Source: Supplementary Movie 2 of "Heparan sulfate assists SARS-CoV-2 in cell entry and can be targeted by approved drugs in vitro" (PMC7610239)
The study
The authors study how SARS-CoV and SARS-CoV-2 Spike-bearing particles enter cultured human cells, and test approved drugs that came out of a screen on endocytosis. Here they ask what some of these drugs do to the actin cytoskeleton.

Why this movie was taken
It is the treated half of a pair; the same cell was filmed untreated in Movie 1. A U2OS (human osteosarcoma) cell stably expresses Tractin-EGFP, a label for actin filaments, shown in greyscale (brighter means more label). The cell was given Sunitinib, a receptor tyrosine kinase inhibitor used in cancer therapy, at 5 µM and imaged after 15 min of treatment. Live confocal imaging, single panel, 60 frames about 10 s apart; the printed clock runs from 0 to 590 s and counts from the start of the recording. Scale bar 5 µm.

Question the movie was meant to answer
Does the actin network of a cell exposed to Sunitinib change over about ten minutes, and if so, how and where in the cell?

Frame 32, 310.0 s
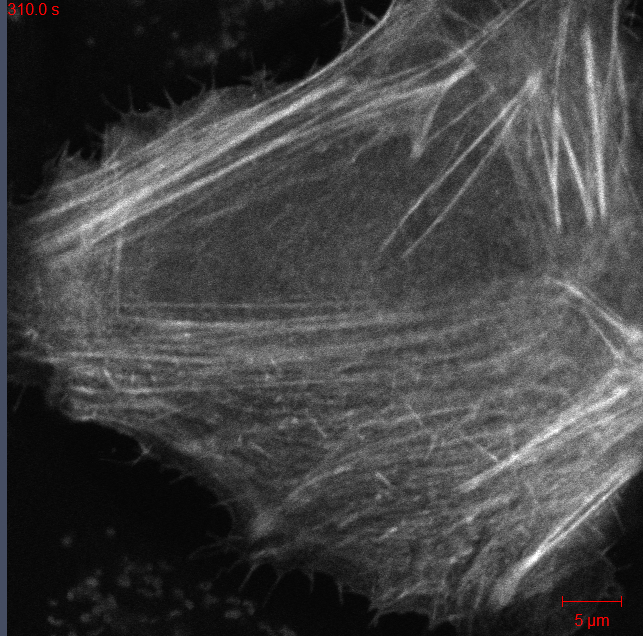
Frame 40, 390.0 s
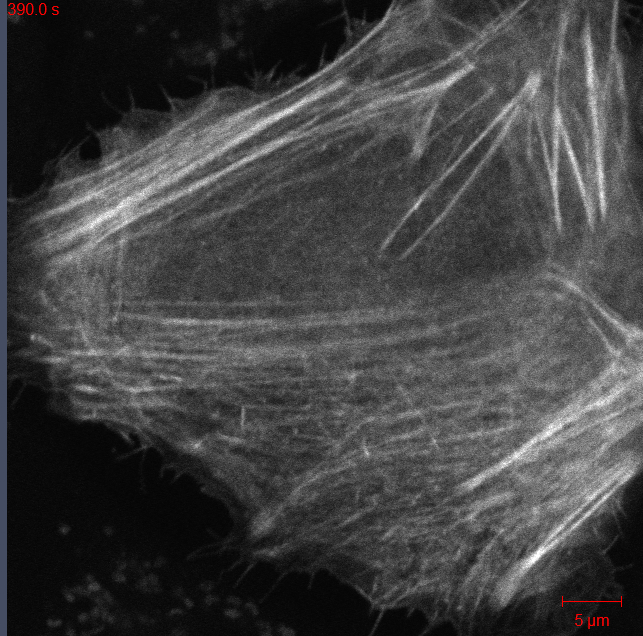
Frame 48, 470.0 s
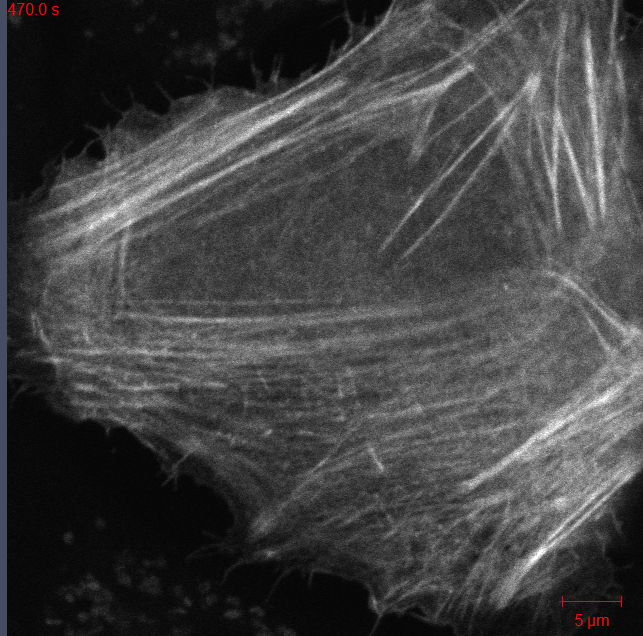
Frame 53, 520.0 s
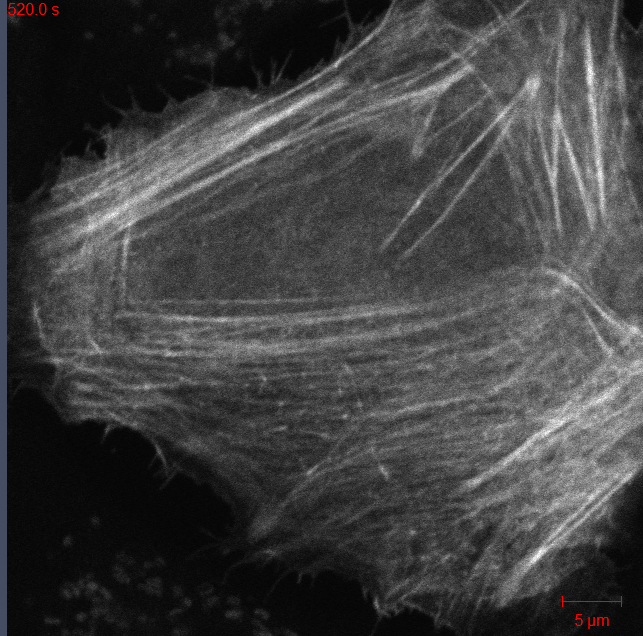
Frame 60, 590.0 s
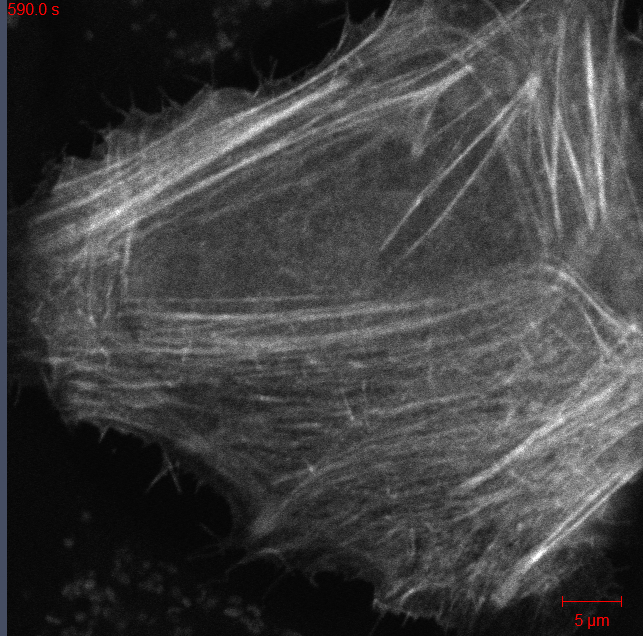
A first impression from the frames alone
One crossing filament travels along its own axis, like a treadmilling bundle, against the arc flow. Seen: the short bright filament that appears at about 350 s is followed to about 590 s and moves toward the margin while the arcs around it move inward. Its displacement is roughly parallel to its own long axis. The outer part extends as the inner part is lost (470-520 s, then 540-560 s), and it turns from oblique to nearly upright by about 570 s. The notes give 2-2.5 µm; the close-ups suggest it could be somewhat more. Inference: axial travel with gain at one end and loss at the other fits treadmilling of a small actin bundle, an option the notes do not consider. A dorsal filopodium gliding or tilting through the confocal plane remains possible. Either way it is mechanically uncoupled from the arc layer.

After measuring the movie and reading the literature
Actin rod grows forward and fades behind
In one Sunitinib-treated human cell, a short actin rod advances about four micrometres along its own length, apparently by lengthening at its front and fading at its back, while the actin layer around it drifts the other way about ten times more slowly; a few other rods measured in this cell and one other treated cell also advance at one end.

What cannot be shown comes first. No mark on the filament, z-stack or membrane label exists, so whether this rod treadmills, glides or grows as a surface filopodium is inferred.

The motion itself is real. A short bright actin bundle crosses the arcs, is traceable from about 290 s, and is nearly gone by 590 s. Its outer end advances 4.0 µm between frames 37 and 58, about 1.2 µm/min, more than the notes say. The direction, about 62°, lies close to its own axis until it turns upright. The arcs beside it drift inward at 0.08-0.17 µm/min, and nearby stress fibres stay within 0.11 µm, so neither flow nor drift carries it.

How it moves is less certain. Within each of two phases the outer end outruns the inner one, and the inner part then fades. Some bright segments stay put and fade after the front has passed; interior texture hardly moves (median 0.13 µm/min). These favour assembly in front and loss behind. Against this, both ends average the same speed over the whole track (0.88 and 0.92), and the first pause of the inner end sits where a near-stationary arc crosses. Fitted tip speed exceeds tail speed in 5 of 5 tracked rods in two cells, but narrowly in two of them, and texture was not stationary in the two Movie 3 rods. I put front assembly with rear loss at about 55%, a tip-growing filopodium at 30%, gliding at 10%.

The rod is not unique, and 'against the arc flow' is not a rule: of three rods tracked here, two go outward and one inward. In Movie 3, another treated cell, two of three rods tried grow from a spot. Short bright transients are roughly ten times rarer in the untreated record of this cell and in the stress-fibre plane of the Movie 3 cell, but the rise covers features parallel to the fibres too. A drug cause is untested.

The source paper reports the rods: Fig. 4d arrows perpendicular new filaments in this cell, Fig. 4e shows their assembly, Fig. S3 shows disoriented segments, and the legend speaks of surface filopodia. I found no account of travel or end speeds. Self-propelled treadmilling bundles are already described in U251 and COS7 cells, with the speckle evidence missing here, and two-phase extension with turning is known for myosin-X filopodia. What remains is a new setting for a known behaviour.

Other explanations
1. Dorsal filopodium growing at its tip, whose base leaves the optical section or loses label: about 30%. For: the paper's legend says filopodia on the cell surface; rods are scarce in the stress-fibre plane (Movie 4); two-phase extension with a turn is known for myosin-X filopodia (PMC5651867); R1 and R2 of Movie 3 keep their start point, as a rooted filopodium would. Against: the main rod leaves its start by 4 µm or more while staying 1-3 µm long in the plane.
2. Gliding of a whole rod: about 10%. For: equal whole-track end speeds, comet-like rod C, non-zero texture shift in R1 and R2. Against: the main rod's length changes and its end speeds differ within phases.
3. Optical-section effect of a static tilted protrusion: about 3%. Against: steady image and intensity, and rods moving in opposite directions at once.
4. Two successive rods taken for one at frames 51-54: about 2% for the track as a whole; possible for the second step, although the front is continuous.

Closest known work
Nearest: PMC13400641 (opened in passages; EMBO Rep 2026). F-actin assemblies, including linear bundles, move in U251 and COS7 cells by polymerisation in front and disassembly behind, changing direction, also on the dorsal membrane and in the cytoplasm; shown with actin speckles and inhibitors. Same: short bundles, axial travel, gain in front and loss behind, turning. Left as new here: only the setting (Sunitinib-treated U2OS, F-tractin label) and the direct comparison with a slow inward arc layer; the mechanism is better shown there.
PMC5651867 (opened in passages): myosin-X filopodia extend in two phases of about 2.4 µm with sharp turns. Differs: leading-edge filopodia, overexpressed myosin X.
PMC7610239 (source, opened): reports the rods and their assembly, not their travel.
PMC7296148 (not opened; abstract opening only): lateral drift of actin bundles in lamellipodia.

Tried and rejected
Free line-segment fits broke when brightness was uneven (frames 51-53, 58-59), used only for axis angle and outer end. Component tracking missed frame 36; threshold tracking followed an arc as the inner end in frames 44-54. Texture shift: informative only for the main rod, arc-contaminated, and not stationary in R1 and R2. Rod R3 of Movie 3 was mis-tracked along a crossing feature (tip -0.16 µm/min) and dropped. Debris registration gave 4-5 px, not shared by stress fibres, so not used as drift. Rod counts: unvalidated filter, not specific to crossing rods; relative noise is similar in Movies 1 and 2 but not in 3 and 4; crossing counts fall within Movie 2 (21.8 in the first third, 15.9 in the last), so no build-up with time.

